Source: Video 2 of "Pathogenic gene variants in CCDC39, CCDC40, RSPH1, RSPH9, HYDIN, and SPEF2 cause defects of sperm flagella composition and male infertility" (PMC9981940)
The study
The authors examine semen and airway cells from men with variants in genes for parts of the axoneme, the microtubule core shared by motile cilia and sperm flagella. They use semen analysis, high-speed video, immunofluorescence and electron microscopy.

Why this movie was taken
It is the high-speed video of sperm from individual OP-1516 II1, who carries two different frameshift variants in CCDC40 (c.248del and c.736_755dup). CCDC40 encodes an axonemal ruler protein. Liquefied ejaculate (10 µl) was filmed at 37 °C with a ×20 or ×40 objective; which one is not stated for this movie. Single greyscale panel, apparently phase contrast, with no fluorescent marker. The file has 17 frames; no clock or scale bar is visible, and the frame interval is not given.

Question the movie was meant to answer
What do the sperm and their flagella look like, and do they move, and if so how?

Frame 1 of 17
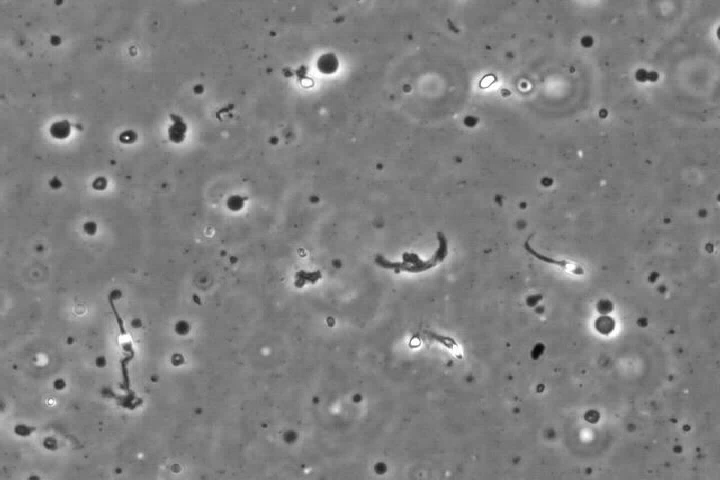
This is liquefied semen from a man with two frameshift variants in CCDC40, and it tests whether sperm can build and drive a flagellum without a normal axonemal ruler. A human sperm normally carries a compact head, a mitochondria-wrapped midpiece and a slender tail roughly ten times the head's length. Inside the tail, dyneins slide the nine outer microtubule doublets around a central pair, and links between doublets turn that sliding into travelling bends. From other work, CCDC40 pairs with CCDC39 along each doublet to set the 96-nm repeat that positions inner dynein arms, the nexin-dynein regulatory complex and radial spokes; without it, axonemes become disorganised [PMC11274998].

Few recognisable sperm are present here, and their tails look abnormal. One phase-bright head bears a curved, tapering flagellum only about two to three head lengths long; another has a short, thick, irregular tail. A third cell's thin process ends in a knob or tight curl, with ragged material on its other side. Such stunting fits failed flagellar assembly, though breakage or tilt out of focus could shorten individual tails. The many compact bodies are mostly smaller than a sperm head, so they are probably shed cytoplasm, cell fragments and debris more than whole germ cells or leukocytes. One frame cannot show whether any flagellum beats.

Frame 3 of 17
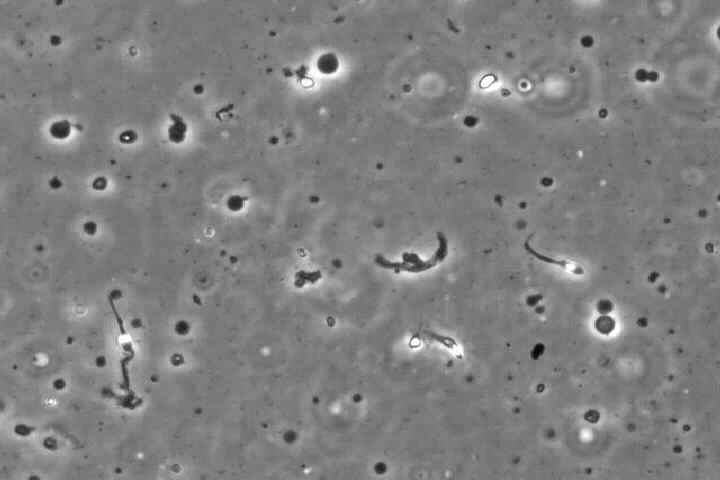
No sperm visibly beats or swims over these two frame steps, but this interval is not yet a test of the flagella. The clearest cell keeps the same curve along its short flagellum, with no bend travelling toward the tip and no swing of the head, and the stubby-tailed and knob-tailed cells also hold their shape and place. A fixed curve needs no dynein work: it can be built into a misassembled axoneme and its surrounding sheath, or be held by stuck crosslinks.

Normal human sperm beat roughly 10 to 20 times a second at 37 °C, so a working tail should change shape within tens of milliseconds, but the frame interval is unknown. These opening frames are almost exact copies of one another: even the smallest free particles, which thermal motion should jostle, stay put. Either very little time has passed or the file barely refreshes its first frames. A beating tail could therefore look just as still here, and neither paralysis nor the state of the fluid can be judged yet.

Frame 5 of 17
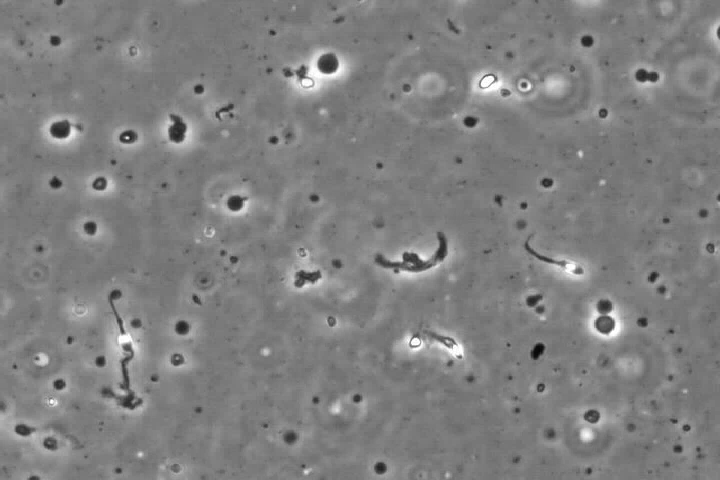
The sperm still show no active movement. The curved flagellum keeps its bend from neck to tip, its head does not rock, and the stubby-tailed and knob-tailed cells also hold their shape through five frames. A beating tail caught by chance at the same phase each time is possible for one cell, but unlikely for three with such different tails. Stiff or inactive flagella therefore fit better, unless the frames span only a small fraction of one beat.

A few small free particles may have shifted by a hair, barely above frame-to-frame noise. If real, this is probably thermal jitter or slight drift, because neighbouring particles show no sweeping or swirling of the kind a beating tail would drive. Loss of inner-arm dyneins and their regulatory links could explain the stillness, but so could dead cells or tails stuck to the glass. These frames cannot separate those causes.

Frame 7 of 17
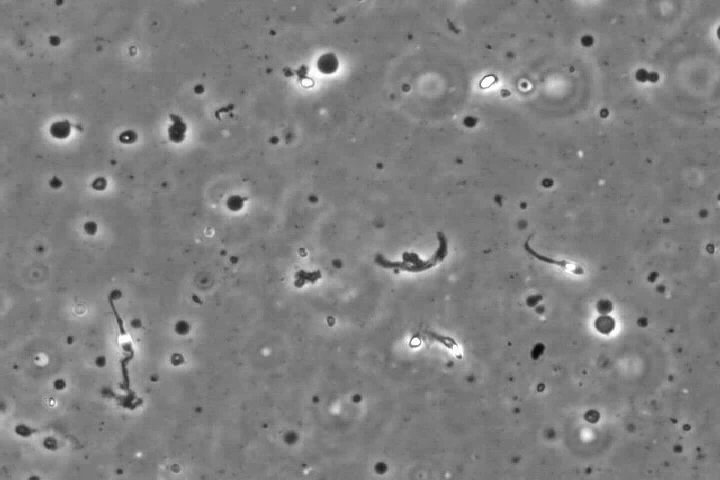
The sperm remain motionless while the fluid around them shows faint thermal motion. The curved flagellum keeps the same arc and tip position, its head does not yaw, and the stubby-tailed and knob-tailed cells hold their shape. A few small round bodies have shifted by a fraction of their width, in different directions rather than together. That pattern suits Brownian jitter better than drift or stirring by a hidden tail, though the shifts are close to the limit of what can be measured.

The jitter offers a rough clock. If these bodies are one to two micrometres wide and free in the fluid, such a shift probably takes tens of milliseconds or more, long enough for a normally beating tail to change shape visibly. This weakens the idea that the frames merely froze a small part of one beat, and favours immotile flagella. It still cannot separate an axoneme unable to beat from a dead or stuck cell.

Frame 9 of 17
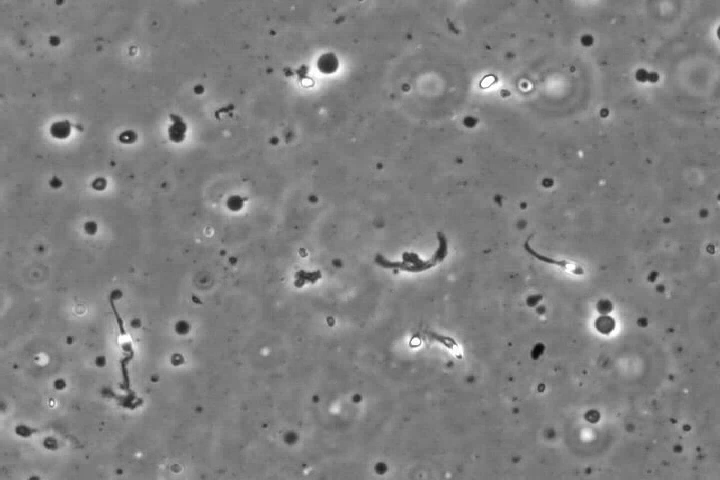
The sperm again show no beat or travel, so the interval adds persistence rather than a new event. The curved flagellum keeps its arc and tip position, its head does not rock, and the stubby-tailed and knob-tailed cells hold their shape. A few small free particles still shift slightly without a shared direction, as thermal motion would produce, and nothing near the tails is being stirred.

The heads are informative too. A free, weakly beating sperm would rock its head against the tail's force, so still heads argue against even a feeble twitch, at least above the visible limit. Heads stuck to the glass would not rock, but their free tails could still bend, and none does.

The thick crescent with a central lump also keeps its shape. It has no clear phase-bright head or slender tail, so it could be a badly malformed sperm with retained cytoplasm, or simply debris; its stillness should not count as evidence of flagellar paralysis.

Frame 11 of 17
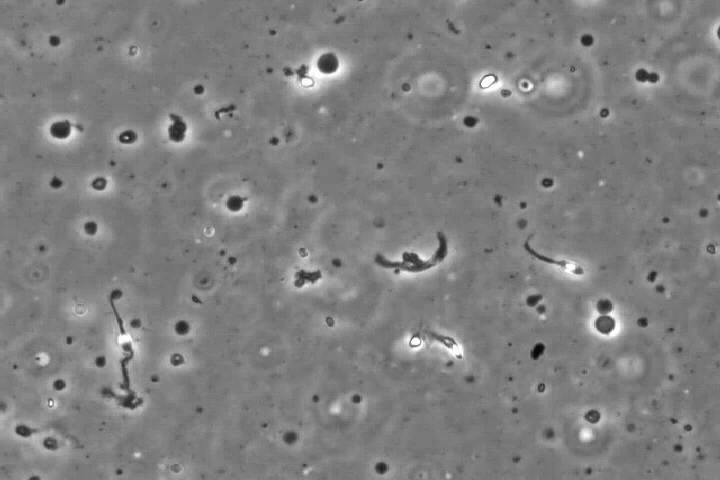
The sperm stay motionless, with no bend starting or travelling in the curved, stubby or knob-tailed flagella, while the fluid around them still shows faint thermal motion. A small oval body beyond the knob-tailed cell, toward the centre, has turned by nearly 20 degrees since the start while its centre has barely moved, and other small bodies have shifted without a common direction, as Brownian motion would produce.

The sperm can serve as a rough ruler. If the curved cell's head is about 5 µm long, the free compact bodies are mostly about 2 µm wide and have moved typically 0.2 µm since the first frame. In a watery fluid at 37 °C that would take roughly 0.03 to 0.07 seconds, and several times longer if the seminal plasma is thicker. A normal tail would pass through a third of a beat or more in that time, enough to change its bend visibly. This supports immotility without proving it, and does not reveal whether axonemal failure, death or sticking is the cause.

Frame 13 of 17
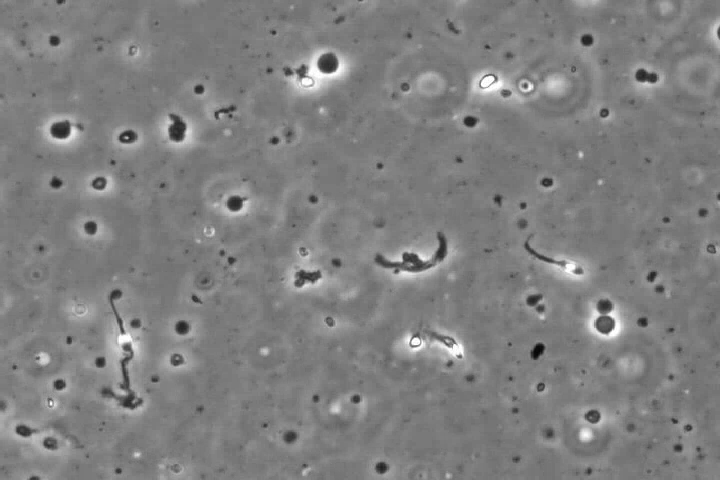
The sperm remain motionless: the curved flagellum keeps its arc and tip position, and the stubby-tailed and knob-tailed cells hold their shape, with no twitch or head rocking. The small free bodies keep wandering by a fraction of their width, mostly in separate directions and no faster near the tails, so no tail appears to be stirring the fluid.

This is how a flagellum with no effective dynein drive would behave. A sperm tail is too stiff for thermal forces to flex visibly, so without motor-driven sliding it keeps whatever curve it was built with or left in. The whole cells' lack of jitter does not prove they are stuck, because bodies this large diffuse much less than the small particles.

The free bodies sort by size as diffusion predicts: the smallest have wandered farthest and the largest hardly at all. That makes the motion thermal rather than flow, and shows that real time is passing while the flagella hold still.

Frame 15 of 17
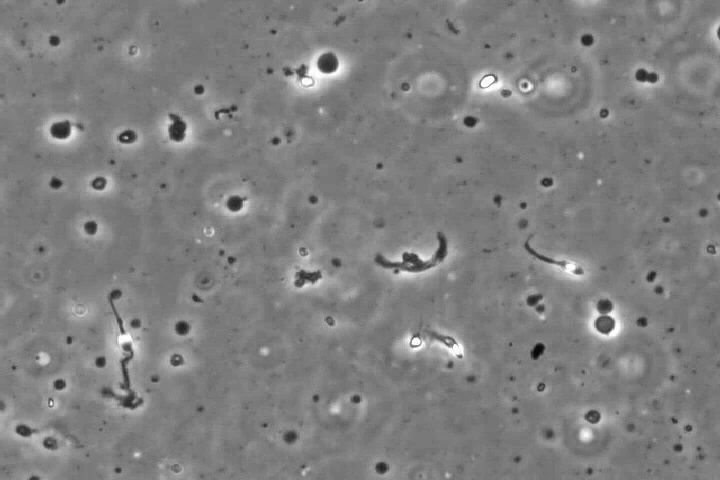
The sperm stay still, and the knob-tailed cell now offers a useful test. On the side of its bright body opposite the knob, a strand runs through a sharp S-shaped kink into the ragged material. This could pass for a beat wave in a single frame, but the kink neither travels along the strand nor changes its curvature, so it is a fixed deformity.

The knobbed process is probably this cell's flagellum. It joins the bright side of the cell body, as the tails of the curved and stubby cells do, while the kinked strand leaves from the dark end, which caps the head away from the tail in those cells. A tail ending in a similar knob also appears on a sperm in another film from the same study. The strand is then more likely debris or a second cell's broken tail stuck to the head, although a misassembled or bent flagellum running that way cannot be excluded.

The curved and stubby tails are also unchanged, and small bodies keep shifting with no common direction. The evidence for paralysis gains persistence but still cannot identify its cause.

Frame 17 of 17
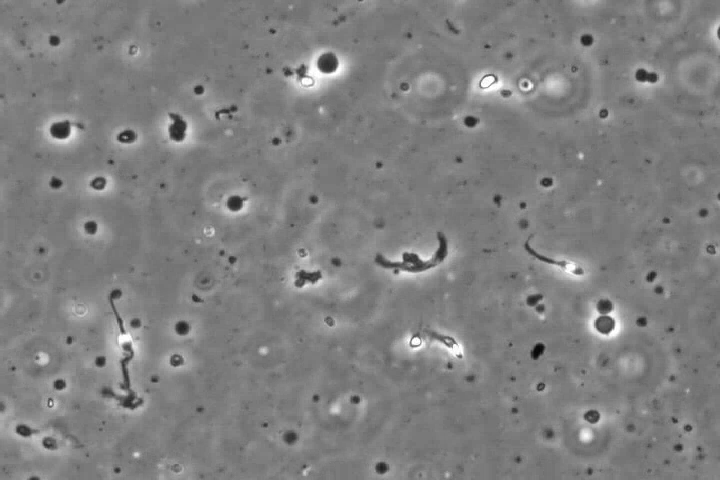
The sperm end the movie as they began, with no beat, twitch or forward movement. The curved, stubby and knob-tailed cells keep their shapes and places, while small free bodies around them have wandered about a quarter of a micrometre, mostly in separate directions, as Brownian motion would move them. Across 17 frames, the few recognisable sperm have short or misshapen tails and show no motility. In another film from the same study, swimming sperm with long tails change their bends from one frame to the next, although the frame intervals of the two films may differ. The unknown interval and small number of cells limit the answer.

A CCDC40 defect could explain both features: a lost ruler would misplace inner dynein arms and their regulators, and a disordered axoneme would give the tail's outer sheath a poor scaffold. In other patients, airway cilia lacking CCDC40 keep a stiff, low-amplitude beat [PMC11274998, PMC8702141], probably driven by remaining outer dynein arms. No such residual beat is visible in these tails. Immotile need not mean dead: another man with CCDC40 variants had wholly immotile sperm, yet living ones could be picked out by a swelling test and fertilised eggs [PMC8702141]. A viability stain and electron microscopy would help separate paralysis from death here.

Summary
A sperm tail swims when dyneins slide the axoneme's microtubule doublets and links between doublets convert that sliding into travelling bends. From other work, CCDC40, with CCDC39, forms the ruler that places inner dynein arms, their regulatory complex and radial spokes [PMC11274998]. In this semen from a man with two CCDC40 frameshift variants, the few recognisable sperm carry abnormal tails. One flagellum is curved and only two to three head lengths long, one is short and thick, and one cell has a knob-ended process, with a kinked strand on the other side of its head that may not be its own.

From frame 1 to frame 17, these tails keep their shape and no head rocks or advances. The first three frames are near copies and test little. After that, small free bodies wander mostly in separate directions, the smallest farthest, as thermal motion predicts, with no sign of stirring by a beating tail. The stillness fits an axoneme unable to beat, perhaps in a tail that also assembled poorly, but death or sticking remains possible.

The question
The movie answers the question partly. The recognisable sperm have short, thickened or curved flagella (clearest in frame 1), and none beats, twitches or swims when frames 1, 5, 9, 13 and 17 are compared. In another film from the same study, swimming sperm change their bends at every frame, though its timing may differ. Only about three cells can be judged, and breakage or tilt could shorten a tail's appearance. The frame interval is not given. Thermal motion of the free bodies suggests the whole movie spans at least some 0.04 to 0.1 seconds, and several times more in thick plasma. That is about half a beat to two beats of a normal tail as a minimum, so normal beating would probably have shown, but a slow or intermittent beat could be missed. The movie supports malformed, immotile sperm in this field. It cannot show that the CCDC40 variants caused this, or whether the cells were alive.

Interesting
1. A small bright body beyond the ragged end of the kinked strand looks round in frames 1 and 5 but narrow and dark-rimmed from frame 7 onward. It could be a flattened body tumbling, but a free body about 2 µm wide needs a second or more for a large thermal turn, longer than the time suggested by the other bodies. Since its glow also fades as the rim appears, it more probably moved in depth through the focus. Confidence is low to moderate. Original timestamps and a focus series would test it.

2. Compact bodies far outnumber sperm. Using a 5 µm head as ruler, about nine in ten of roughly a hundred are 1.3 to 4 µm wide, smaller than typical leukocytes, so many may be shed cytoplasm or cell fragments. Confidence is low to moderate, because the magnification is unknown. DNA, CD45 and germ-cell staining would sort them.

3. The S-shaped kink stays fixed, and its strand leaves the end of the head opposite the probable tail. It is therefore more likely adherent debris or a stuck broken tail than this cell's own failed axoneme. Confidence is low. Tubulin staining with correlated electron microscopy would distinguish these.

